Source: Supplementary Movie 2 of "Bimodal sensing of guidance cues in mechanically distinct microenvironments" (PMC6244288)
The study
The authors print narrow lines of type-I collagen on polyacrylamide gels of defined stiffness, as parallel lines (to mimic aligned matrix fibres) or crossed grids, and film how human breast carcinoma cells behave on them, with or without drugs that target the cytoskeleton or adhesion signalling.

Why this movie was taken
It is the vehicle control (DMSO) on stiff parallel lines (G' = 50 kPa); a companion movie shows the same control on soft gel (2.3 kPa). Cells are MDA-MB-468, triple-negative breast adenocarcinoma. Two panels show the same field: left, transmitted light with the collagen line pattern overlaid in red; right, transmitted light alone. The cells carry no fluorescent marker. Lines run horizontally, are 1 µm wide and spaced 15 µm apart, which can serve as a scale. The printed clock (hours : minutes) runs from 00:00 to 01:57 over 53 frames, a little over 2 min apart.

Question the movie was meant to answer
How do the shape, edges and position of untreated cells change over time on stiff parallel collagen lines, if at all, and does this relate to the lines?

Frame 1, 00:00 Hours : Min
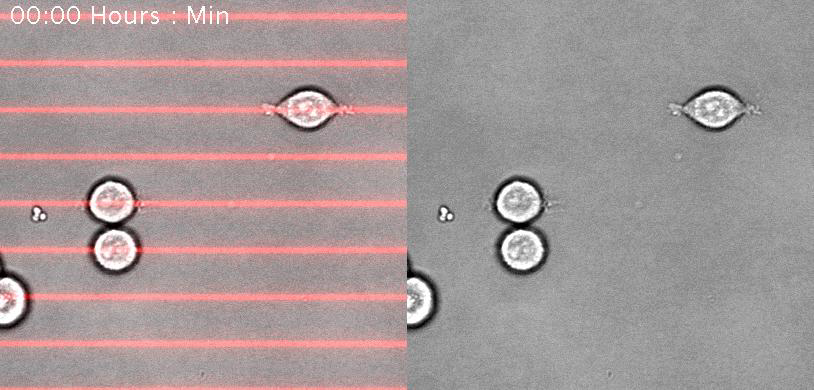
These breast carcinoma cells can grip the surface only where collagen is printed, because bare polyacrylamide resists adhesion. In work on other cells, integrins (mainly α1β1 and α2β1) bind type-I collagen and recruit talin, vinculin and FAK. Actin polymerisation then pushes the edge forward, while myosin II pulls on the adhesions. A stiff gel resists that pull, which lets adhesions strengthen and favours spreading. On a 1 µm track, adhesion and traction should be confined to one axis. With only vehicle present, the movie asks whether that confinement is enough to shape and move the cells.

The cells are at different stages of engagement. The isolated cell is already polarised along its line: its body tapers to two opposite points, each ending in a small ruffled protrusion on the collagen, with a total span of about 29 µm. It has no single front yet. The upper cell of the touching pair is still a sphere about 14 µm across, but fine protrusions emerge on both sides at its line, so it is probably starting to spread. Its partner and the cell at the field edge are round and refractile, with no clear protrusions, which suggests weak attachment, although rounding for mitosis could look similar.

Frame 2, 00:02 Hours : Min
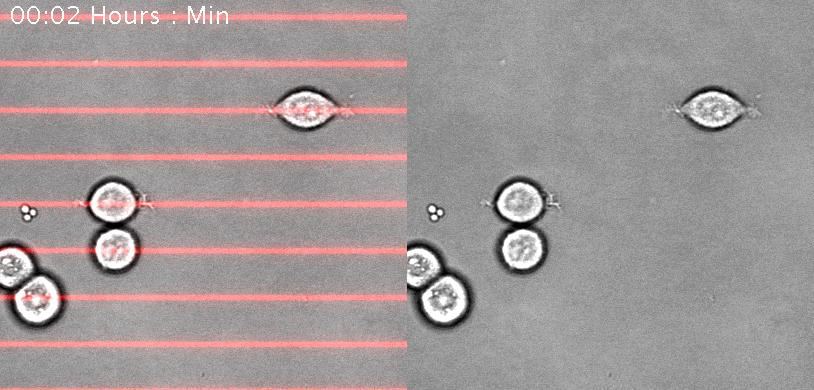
The upper cell of the touching pair is beginning to probe its collagen line in both directions. Its protrusions now reach roughly 4 to 6 µm past the body, and the longer one has branched. Actin polymerisation probably drives this growth, with integrins holding whatever lands on collagen. Some side branches stray over bare gel, so the line may select which protrusions persist rather than where each one forms. The body is still nearly round, so traction has not yet reshaped it. Its partner remains a smooth sphere.

The cell at the field edge shifted about 10 µm in two minutes, bringing a touching neighbour into view. Both are round, without protrusions, and the displacement is far too fast for ordinary crawling, so fluid flow probably carried them. This strengthens the earlier reading of weak attachment: they have little or no grip.

The isolated cell keeps its spindle shape and both ruffled tips, still without a dominant front.

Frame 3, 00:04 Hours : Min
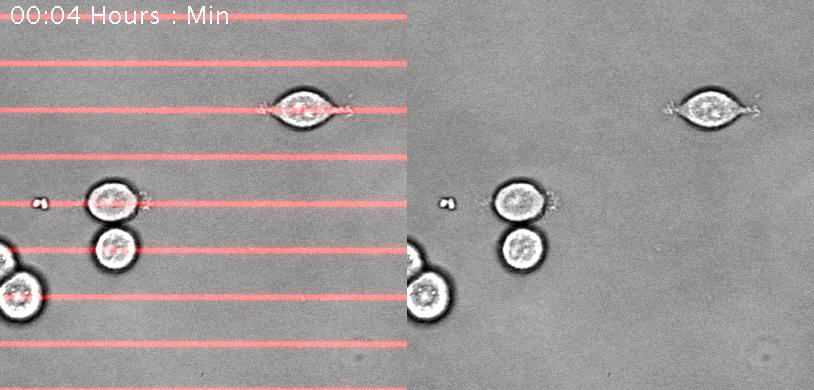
The upper cell of the touching pair is starting to yield to its collagen line: its body has gone from nearly round to a slight oval, longer along the line and a little narrower across it. Adhesions at its two ends are probably now firm enough for tension to pull the cell out along one axis. Its protrusions have not lengthened. The branched one has collapsed into a short tuft, as expected if branches over bare gel fail to anchor and retract. The partner touching it remains a sphere.

The isolated cell keeps both tips on collagen while one end of its body thins into a narrower neck. Its body may have shifted about 1 µm toward the opposite tip, too little to call migration.

The loose pair moved about 6 µm back toward the field edge, still joined by a flattened contact, so the cells hold each other better than the substrate. Nearby particles drifted the opposite way, so a steady, uniform flow cannot explain the motion; local eddies or a loose tether are likelier.

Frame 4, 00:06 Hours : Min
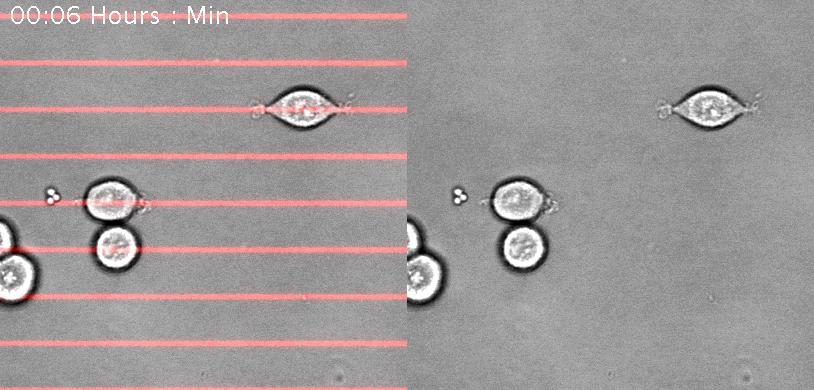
The upper cell of the touching pair is starting to couple its body to the collagen. The side bearing the tufted protrusion now draws out into a short cone on the line, where before it ended in a blunt curve. Cortex and cytoplasm are probably being pulled toward anchored adhesions there. The opposite side has only a faint protrusion on the line and stays rounded, so engagement is uneven. Overall body length has barely changed, and the partner remains a sphere.

The isolated cell extends both ways at once: its ruffled tips now span about 33 µm. The narrow neck noted at 00:04 is still present, but it stands out less because the opposite flank now tapers too. Its body has not clearly advanced, so the two ends probably pull against each other.

The loose pair moved another 6 µm or so, largely across the lines and still in contact. Collagen is not guiding this displacement, which supports passive drift with little grip.

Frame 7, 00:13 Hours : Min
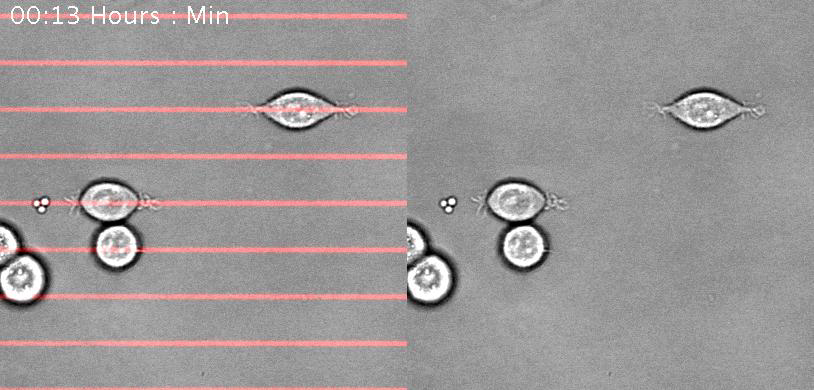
The upper cell of the touching pair now engages its collagen at both ends, resolving the unevenness seen at 00:06. The formerly rounded side has tapered to a point and carries a splayed fan of thin protrusions about 5 µm long. On the other side, the tuft briefly curled over bare gel, then came to lie along the line, reaching about 7 µm. The body lengthened from roughly 16 to 18 µm and narrowed slightly, approaching a lemon shape. Probably the protrusions explore sideways, while only those anchored on collagen persist and transmit myosin tension.

Its partner stays round, though a fine spike on its line may be a first contact.

The isolated cell stretches to about 37 µm and slims. Its body creeps 1–2 µm along the line toward the pair, yet both ends stay extended, so this could be an imbalance of pull rather than committed migration.

The loose cells keep wandering back and forth, still without visible protrusions, consistent with poor grip.

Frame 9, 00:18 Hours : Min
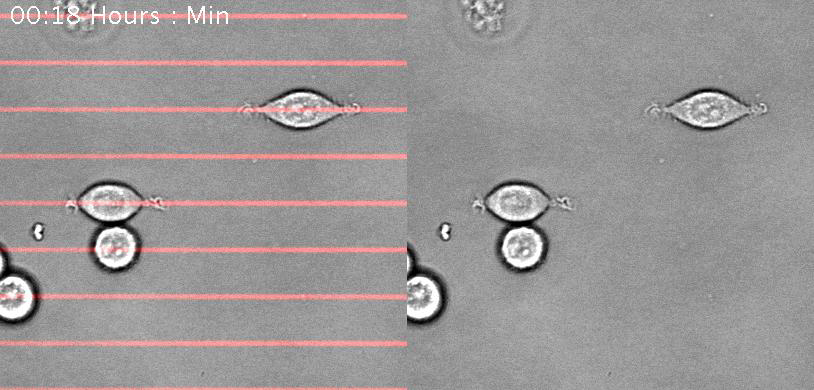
The upper cell of the touching pair keeps converting its foothold on collagen into body shape: it lengthens steadily from about 19 to 21 µm, with both ends now drawn to points on the line, while its protrusive tips hardly advance. Cytoplasm and cortex are probably moving into the bases of protrusions already anchored, with myosin tension keeping the flanks taut. The tufts still splay and curl over bare gel without lasting sideways growth.

Its partner stays spherical, and the spike seen at 00:13 is gone, so that was at most a transient contact. The partner nonetheless holds its position while the loose cells swing 6 to 12 µm across the lines, so it is probably tethered by its spreading neighbour or by adhesions hidden beneath it.

The isolated cell remains stretched along its line at 37 to 39 µm, but its body shifts back 1–2 µm, away from the pair. This undoes the creep noted at 00:13 and supports fluctuating traction between two competing ends rather than directed migration.

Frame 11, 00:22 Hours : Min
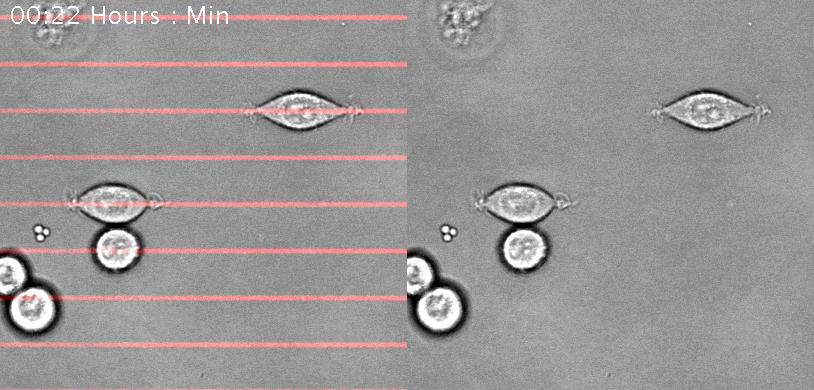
The anchored cells keep pulling body mass out along their collagen lines without going anywhere. The upper cell of the touching pair lengthens from about 21 to 23 µm at nearly unchanged width, while its protrusive tips gain at most a micron or two. On one side a protrusion bows into a loop over bare gel as a thin finger stays on the line; on the other, the fan splays, then curls back. Actin is probably still pushing in several directions, with only the collagen-bound part able to resist retraction.

The isolated cell's tips remain about 38 to 39 µm apart, yet its tapered body grows from about 27 to 30 µm, filling the bases of its existing protrusions. Its centre stays put, as expected if traction at the two ends roughly balances.

The partner remains round and in place. The loose pair drifts about 7 µm obliquely across the lines, still attached to each other, so contact with collagen alone has not captured them.

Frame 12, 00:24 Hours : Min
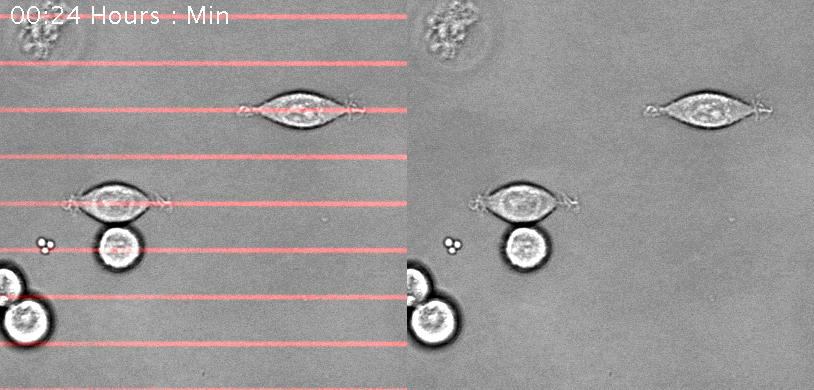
The isolated cell now probes further along its collagen while its body stays put. The end facing the touching pair sends its protrusion about 2 µm further along the line, widening the tip-to-tip span from about 38–39 to 41 µm, while the opposite tuft still splays over bare gel and gains little. Actin has probably pushed ahead on the collagen faster than myosin tension can draw the body in behind it, so this is a bid for ground rather than migration.

The upper cell of the pair pauses in elongating: its body stays near 23 µm while its protrusions remodel. The loop over bare gel opens into short slanted fingers near the line, further evidence that unanchored membrane does not last.

The partner remains round and in place. The loose pair slips another 4 µm or so, mainly across the lines; nearby particles share that cross-line motion this time, supporting passive drift by local currents.

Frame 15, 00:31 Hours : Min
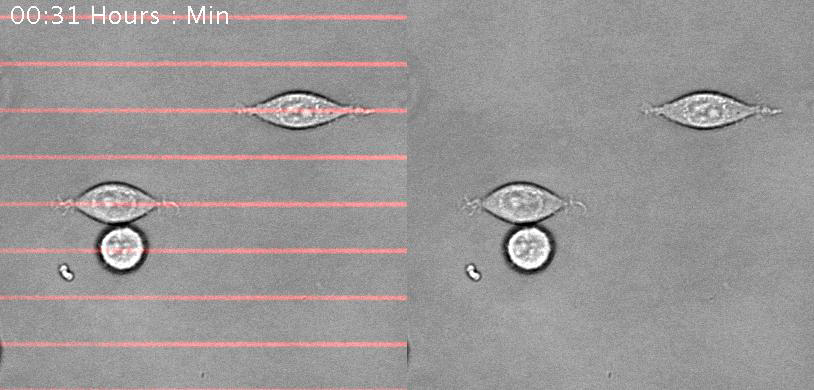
The two anchored cells keep lengthening on their collagen while the unanchored ones are lost. The upper cell of the touching pair resumes after its pause: its body grows steadily from about 23 to 27 µm at nearly constant width, and its dark rim thins, so it is probably flattening as cytoplasm is drawn toward both ends. Its tips now span about 40 µm, although one finger still curls over bare gel.

The isolated cell tests its two ends in turn. The end facing the pair shoots a thin spike about 5 µm along its line by 00:29, then withdraws it by 00:31, while the opposite protrusion gains about 3 µm. Being on collagen therefore does not guarantee that a protrusion lasts; adhesions probably must also mature under load. Its body lengthens to about 32 µm without net travel.

The round partner stays beside its neighbour, whereas the loose pair, still drifting across lines, has left the field, consistent with weak grip.

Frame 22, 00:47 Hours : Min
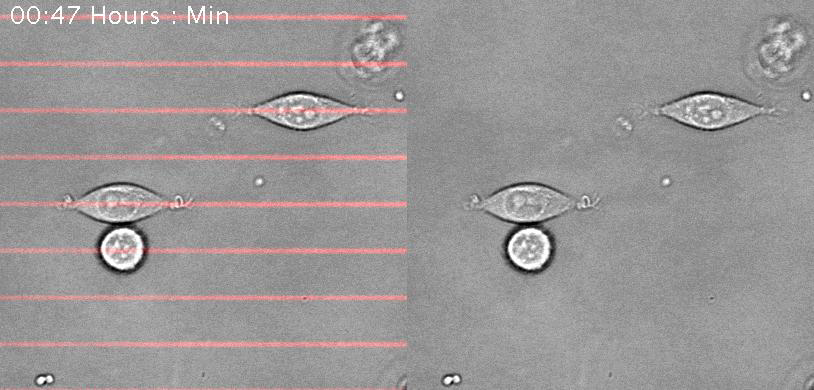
The upper cell of the touching pair is now holding its stretched shape by something firmer than its protrusions. At 00:36 both tufts shrink to small curls, cutting the tip-to-tip span from about 40 to 35 µm, yet the body does not recoil. The load is therefore probably borne by adhesions at the body's pointed ends, while the tufts beyond mostly explore. They regrow, reaching about 44 µm by 00:47, still looping over bare gel. The body lengthens from about 27 to 30 µm, mostly by 00:40, then nearly plateaus. Most of the gain is at the end facing the isolated cell, so the centre moves only about 1–2 µm.

The isolated cell seems close to its own limit: body about 32 µm, span near 45 µm, centre unmoved while both tufts splay and regroup. This fits pull balanced between two anchored ends.

The partner stays spherical and in place while a nearby particle drifts about 35 µm, supporting a tether, but not spreading.

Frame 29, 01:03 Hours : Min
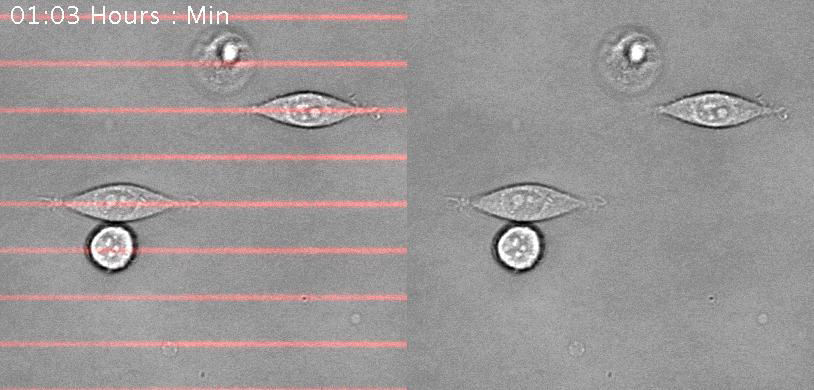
The upper cell of the touching pair is still spreading along its collagen, so the near-plateau at 00:47 was only a pause. Its body lengthens gradually from about 30 to 37 µm and its span reaches about 50 µm. Both ends gain while its centre stays put, and its edge contrast fades, so it is probably flattening as adhesions at both ends share the load.

The isolated cell's balance may be tipping. The end facing the pair keeps remaking its tuft until 00:58, then loses nearly all of it by 01:03, leaving a bare point on the line; the opposite tuft remains. Its body keeps its length but sits about 2 µm further from the pair. Uneven protrusion could precede migration, but this shift is no larger than its earlier fluctuations.

The partner remains spherical but slides about 3 µm along its line, past its neighbour. A thin spike appears on its collagen at 00:51 and disappears, so any tether is compliant, and it still has no lasting visible grip there.

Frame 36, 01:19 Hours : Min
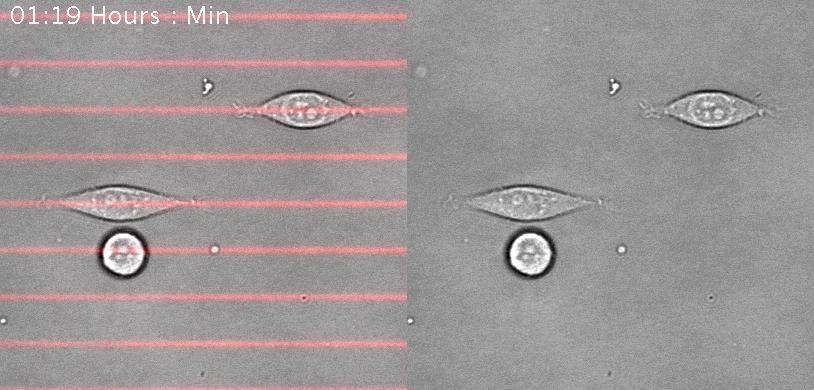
The upper cell of the former pair goes on spreading along its collagen even as its round partner comes away, so that contact is not needed to hold its shape. Its body lengthens from about 37 to 41 µm and thins slightly, with both ends extending. The tufts loop, splay and partly shrink without the body recoiling, again suggesting that adhesions nearer the body carry the load.

The partner starts to ease away by 01:05, but a clear gap opens only by 01:12 and is 1–2 µm wide at 01:19. It slides some 6 µm along its line, mostly between 01:07 and 01:14, reversing its earlier slide, then nearly stops. A small tuft on its line appears at 01:07–01:10 on the side toward which it then moves, so a brief pull on collagen could have helped. However, a loose round cell sweeps by in the same minutes, and the partner is also displaced 1–2 µm across its line in that cell's direction, so a current probably contributes. It stays spherical. Because it remains near its line, weak adhesions beneath it now look likelier than tethering by the neighbour, although an unseen thin tether is possible.

The isolated cell regrows its lost tuft by 01:05, and its body settles back about 1 µm toward the former pair. The asymmetry at 01:03 was therefore a fluctuation, not the start of migration.

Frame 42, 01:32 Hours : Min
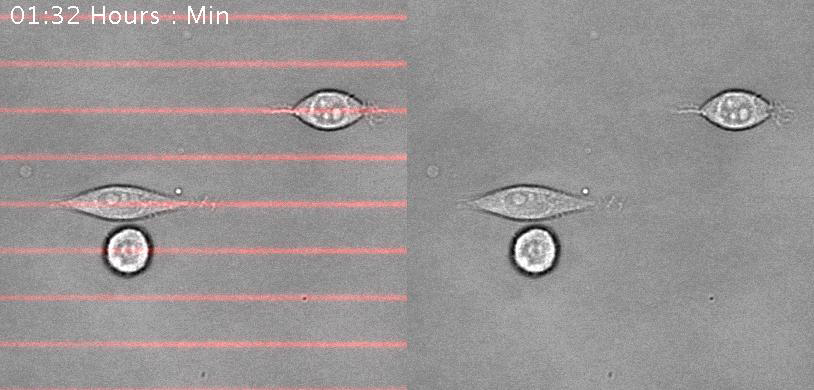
The isolated cell has broken its two-ended stalemate and shifted along its collagen, away from the other two cells. Its far tuft gains about 5–6 µm by 01:25; then, mostly between 01:25 and 01:30, the opposite end gives way and the body's trailing point jumps about 8 µm. The body shortens from roughly 31 to 23 µm, rounds slightly, and its centre ends up 7–8 µm further along, well beyond its earlier 1–2 µm fluctuations. Adhesions at the trailing end probably failed under myosin tension, letting stored stretch recoil toward the end that held. The trailing protrusion collapses to a bead by 01:28, but a thin process about 8 µm long lies on the line by 01:32. This is probably a new probe, though a retraction fibre is possible, so persistent migration is unproven.

The spread cell stays near 40 µm with its centre almost still while its tufts remodel, suggesting that its ends still hold. The round partner shifts back about 1 µm and meets its neighbour again by 01:23, so their separation was temporary; it is still not spreading.

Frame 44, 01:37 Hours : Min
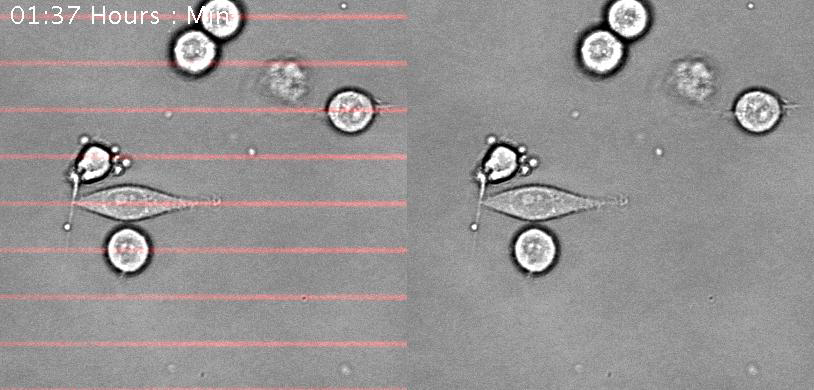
The isolated cell has lost its stretched shape: what looked at 01:32 like a possible step along the collagen now reads better as the first stage of release. Between 01:34 and 01:37 it snaps from a 22 µm spindle into a sphere about 15 µm across, and its centre jumps about 7 µm further the same way. The trailing process shrinks to a faint remnant, so it never became a holding adhesion. Thin straight strands about 6 µm long remain at the far end, probably retraction fibres or the last anchored contacts. Adhesion failure under cortical tension seems likely. In HeLa cells, partial loss of adhesion is enough to make interphase cells round by actomyosin contraction and leave retraction fibres (PMC10165398). Mitosis leaves such fibres too, so entry into mitosis remains possible.

The spread cell stays elongated but yields in the same interval and in the same direction: its far process shortens about 5–6 µm and its body shifts about 3 µm away from that end, where a strand from a drifting, blebbed, probably dying cell now crosses. Several loose cells arrive at this moment, so a shared disturbance of both cells is possible. The partner remains round in place.

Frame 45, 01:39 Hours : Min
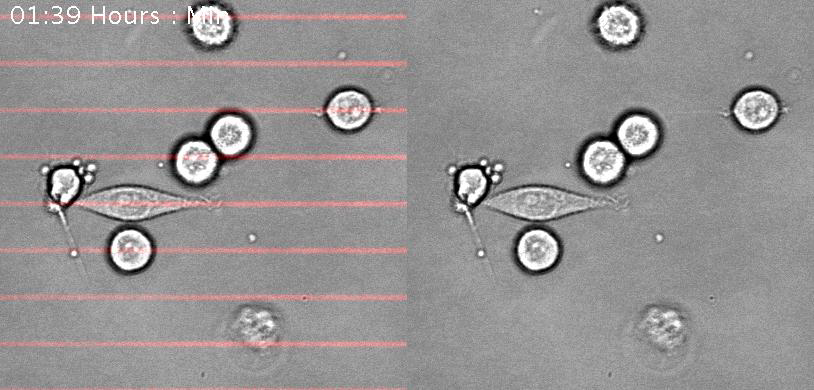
The isolated cell has not let go of its collagen, but little still holds it. Its straight strands at the far end shorten to a small tuft, and a short knob stands on the line at the opposite side, where the trailing remnant was; each is about 2–3 µm long. These could be new probes like those of the cell that later spread, but they are no longer than the remnants seen two minutes ago, so shrinking retraction fibres are at least as likely. In HeLa cells, fibre tips stay in place during mitotic rounding but slip during forced detachment (PMC10165398); the shortening here therefore leans toward detachment. Bright spots resembling its nucleoli are still visible, which also leans against advanced mitosis. Its body hardly moves.

Its remaining hold matters because the medium is moving: the unattached pair probably travelled about 35 µm across the lines, and a pale, granular, probably dead cell about 80 µm, if these are the same cells. The round partner shifted only about 1 µm, again suggesting weak adhesions beneath it.

The spread cell yields much more slowly. Its body keeps its length and creeps only about 1 µm further the same way even as the blebbed cell swings against its far end, while its free tuft splays into fine fingers.

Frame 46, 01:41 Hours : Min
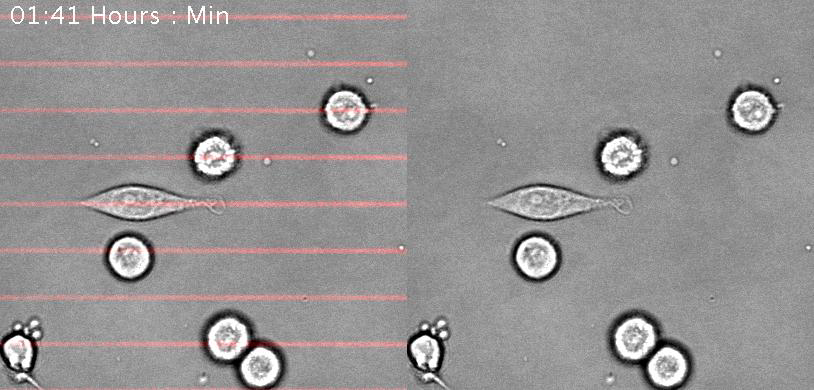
The spread cell's hold on collagen survives the departure of the drifting blebbed cell, yet its body keeps advancing. That cell is swept off about 55 µm, mostly across the lines, with its strand, leaving the spread cell's far end as an intact sharp point on its line. Body length is nearly unchanged, so adhesions, not contact with the drifter, probably bear the load. Its nucleus moves another 1.6 µm toward the opposite tuft, making about 5 µm in one direction since 01:34. Before then it had wandered by less than 2 µm in nearly an hour, so this exceeds its fluctuations: the two ends are probably no longer balanced. The tuft changes from fine fingers to a loop bowing over bare gel.

The isolated cell loses the knob facing the spread cell; only a short protrusion remains opposite. It shows no re-spreading, and its body moves only about 1 µm.

The round partner slips about 2.5 µm across its line, parting from its neighbour again, as unattached cells, if correctly matched, travel 40–65 µm the same way. That fits a weak, compliant hold under flow, rather than collagen-guided movement.

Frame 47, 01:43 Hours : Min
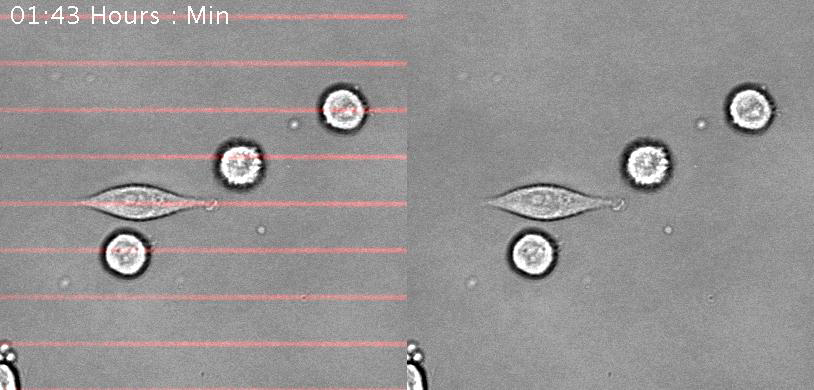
The spread cell's shape again proves independent of its exploratory tip. The loop bowing over bare gel collapses to a small curl within two minutes, pulling that tip back about 2–3 µm, yet the body neither shortens nor recoils; its advance only pauses. Membrane off the collagen probably retracts for want of integrin anchorage, while adhesions nearer the tapered ends keep carrying myosin tension.

The isolated cell's remaining protrusion fades to barely visible, and it stays round on its line. Any attempt to re-engage after rounding has therefore stalled, leaving both weak residual attachment and mitotic rounding possible.

The round partner recovers about 1 µm toward its neighbour and shows fine spikes near its collagen on one side, consistent with a compliant hold, though such spikes have been transient before. By contrast, the touching floating pair leaves the field, and a rough-surfaced round cell, if correctly matched, moves about 8 µm obliquely off its line, so passive drift still sorts gripped from ungripped cells.

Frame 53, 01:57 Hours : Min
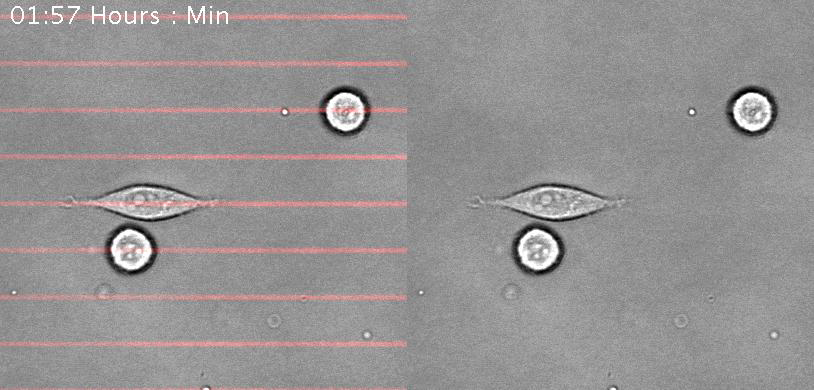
The spread cell is now moving along its collagen in one direction. Its nucleus advances steadily by about 3 µm toward the tufted end, bringing the total since 01:34 to about 8.5 µm in 23 minutes, roughly 22 µm per hour, after nearly an hour with almost no net movement. The body's shoulder fills in behind the leading tuft as the far flank thins into a trailing process. Unequal traction probably carries nucleus and cytoplasm toward the end that holds better. Flow alone is an unlikely cause, because the rounded isolated cell does not move along with it. Other breast carcinoma cells (MDA-MB-231) on narrow lanes switch spontaneously between a spread state and a moving state (PMC11062138), and this could be such a switch. The trailing end, a bare point since 01:41, sends out a small tuft at 01:55 that extends about 5 µm by 01:57, so it can still compete and the movie ends too early to show whether the run lasts.

The isolated cell shows fine spikes at 01:46, then stays round and becomes smooth, neither re-spreading nor visibly dividing, so mitosis remains unresolved. The partner returns about 2 µm to touch its neighbour again by 01:52, its spikes gone. Both hold position while the rough-surfaced cell is swept to the field edge by 01:50, supporting weak attachment.

Over two hours, collagen set the axis of elongation and of movement, and lasting spreading required both ends to hold.

